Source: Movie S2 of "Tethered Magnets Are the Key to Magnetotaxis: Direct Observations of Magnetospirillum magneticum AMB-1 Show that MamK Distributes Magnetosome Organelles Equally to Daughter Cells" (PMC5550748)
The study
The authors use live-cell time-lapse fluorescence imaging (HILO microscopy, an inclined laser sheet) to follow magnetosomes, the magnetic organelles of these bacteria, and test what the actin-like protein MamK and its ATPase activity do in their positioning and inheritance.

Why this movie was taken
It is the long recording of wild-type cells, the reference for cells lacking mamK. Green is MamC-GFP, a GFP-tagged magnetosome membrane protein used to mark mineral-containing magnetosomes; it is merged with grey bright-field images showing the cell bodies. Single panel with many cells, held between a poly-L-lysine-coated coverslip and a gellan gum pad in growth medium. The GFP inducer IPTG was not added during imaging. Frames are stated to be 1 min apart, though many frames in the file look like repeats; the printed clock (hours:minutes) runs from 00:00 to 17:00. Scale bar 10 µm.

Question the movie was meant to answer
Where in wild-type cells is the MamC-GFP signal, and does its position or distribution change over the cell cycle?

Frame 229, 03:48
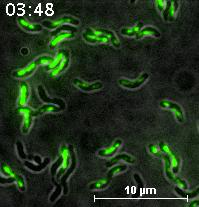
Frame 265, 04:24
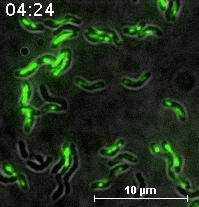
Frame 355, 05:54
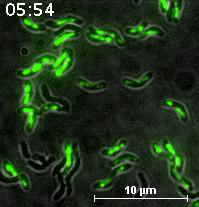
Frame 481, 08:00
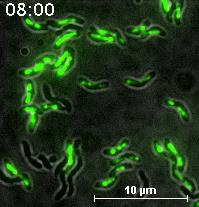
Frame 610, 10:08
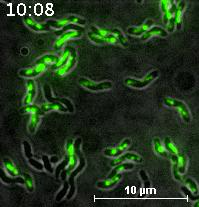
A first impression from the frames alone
Bright segment replaced within one cell: the newer MamC-GFP segment takes over while the original cluster fades. Seen: at the start the label is concentrated in a cluster in the half away from the partner. From about 02:30 a faint tail on the partner side brightens into a second segment, which becomes the brightest object in the area. Late in the movie (about 15:00-17:00) the original cluster fades to a weak streak while the newer segment stays near saturation. Note 5 called the newer segment 'outer'; the contact sheets place it on the partner side. The two lie in one envelope under similar illumination, so uniform bleaching does not easily explain the reversal. Inference: new MamC-GFP or new magnetosomes may go preferentially to one part of the chain, so old and new segments are not equivalent. Alternatives: display saturation hides fading of the newer segment, the outer half tilts out of focus, or the partner's chain overlaps the newer segment after the bodies came apart at about 04:40.

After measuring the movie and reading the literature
Brighter half of magnetosome chain switches over time
In one magnetic bacterium the half of its labelled magnetosome chain beside a neighbouring cell brightens about threefold and overtakes the original cluster, a change of that size seen in none of ten other cells or cell groups measured, and with no depth or age information its cause cannot be told.

The tests that would settle cause, a z-stack, an age label for MamC and unclipped data, are not available. What follows is one cell, 1 of 11 objects measured.

AMB-1 carries a fragmented magnetosome chain that stays fixed along the cell. At the start two cells lie end to end, apparently late in division (inference), and the lower one has a bright cluster in its outer half and a dim tail toward the junction. After drift correction, the tail's flux rises from about 5k at 02:00-03:00 to 15.5k at 06:00 while the outer cluster stays at 6-8k. It overtakes at about 03:30-04:00, before the bodies shift at about 04:40, and crosses that shift without a step. It lies in the lower cell's envelope. The outer/inner ratio falls about sixfold. None of ten comparison boxes changes as much; four shift 1.5-fold or more, several of them clipped or including neighbours.

From 8 to 16.5 h both segments fade. The newer one looks constant because its green is clipped; its flanks fall 24-37%, close to the field's 29-38%. The outer cluster loses 42% of fitted flux but 51-57% on the same flank test. So unequal fading survives a clipping check in this cell, which speaks against clipping as the whole answer.

Focus is a serious confounder. The inner half's bright-field edge is weak at first and sharpens during the hours its green rises; late on, the outer edge weakens while the inner one holds. Field green doubles and falls, and many cells start dim and brighten. Against a pure focus account, the inner segment goes on rising after its edge is as sharp as the outer. I favour growth or settling into the light sheet plus ordinary accumulation, at about 60%.

An earlier supporting case, the isolated right-hand cell, did not survive a threshold-free measure and is withdrawn. Movie S3's wild-type cell shows no takeover, a weak test. S1 has no GFP and S4 lacks mamK.

The paper uses this movie to show static position and does not follow segment intensity in wild type; its one brightening focus is in a mamK deletion cell. The nearest known work shows that wild-type AMB-1 inserts new magnetosomes at several internal sites. What is left as new is one time course of unknown cause.

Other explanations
1. Preferential addition of MamC-GFP or new magnetosomes to the partner-side (probably new-pole) half (about 18%). For: inner flux triples while the outer stays 6-8k; unequal fade survives the flank test. Against: 0 of 10 comparison boxes match; S3 cell shows none (weak); needs pulse label and z-stack, not available.
2. Pure focus/light-sheet change with no added label (about 14%). For: edge contrast follows brightness in both phases. Against: rise continues after edges match.
3. Partner's chain overlapping (about 5%). For: bodies abut. Against: B-channel outline puts the segment in the lower envelope with the partner's own focus above; rise precedes the shift.
4. Transfer of label from outer to inner (about 3%). Against: outer flux does not fall during most of the rise (7.3k at f211, 6.1k at f361, 6.6k at f481), far too small a change for the 8k gained.

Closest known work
Nearest: PMC9512821 (passages opened). Wild-type AMB-1 MamI-Halo pulse-chase: new magnetosomes are added at multiple internal sites; newly made MamI goes only to new ones, MmsF to old and new. Same: stretches of unequal age in one AMB-1 chain. Differs: not MamC, no partner-side preference or brightness reversal in the passages read. Left as new: at most one cell's time course of a segment brightening and overtaking, cause unknown.
PMC5059902 (passages opened): MSR-1 MamC-EGFP chains move from new pole to midcell in about an hour. Same: label near the new pole around division. Differs: other species, movement of the chain.
PMC5550748 (opened, source): static chains; Fig. 3B brightening focus in mamK deletion.
PMC11332177 (opening of abstract only): Mms6 only in crystal-containing magnetosomes; label can differ within a chain.

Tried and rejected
Withdrawn from my first version: the isolated right-hand cell as a second case of unequal fading. Its -78% came from a threshold; without it the halves fall 34% and 28%, ratio 0.72 to 0.66.
Weakened: 'the original fades no more than the field'. True for fitted flux (-42% against -38%), not for flanks (-51/-57%).
Also rejected: repeated frames; sudden appearance at f279, caused by a shifting body; inner peak as a measure of fade, clipped; partner overlap, disfavoured.
Limits: halves in boxes are not true segments; some boxes are clipped early (vertical, bottomBright, diag2) or take in neighbours and divisions. Box ratios f121 to f991: isoA 0.48-0.64, isoB 0.69-0.88, right 0.70-0.66, vertical 1.05-0.67, bottomBright 0.91-1.40, midUpper 1.23-0.87, midMiddle 1.30-1.64, midLower 1.22-0.61, topLeft 0.82-0.94, diag2 1.00-1.65.

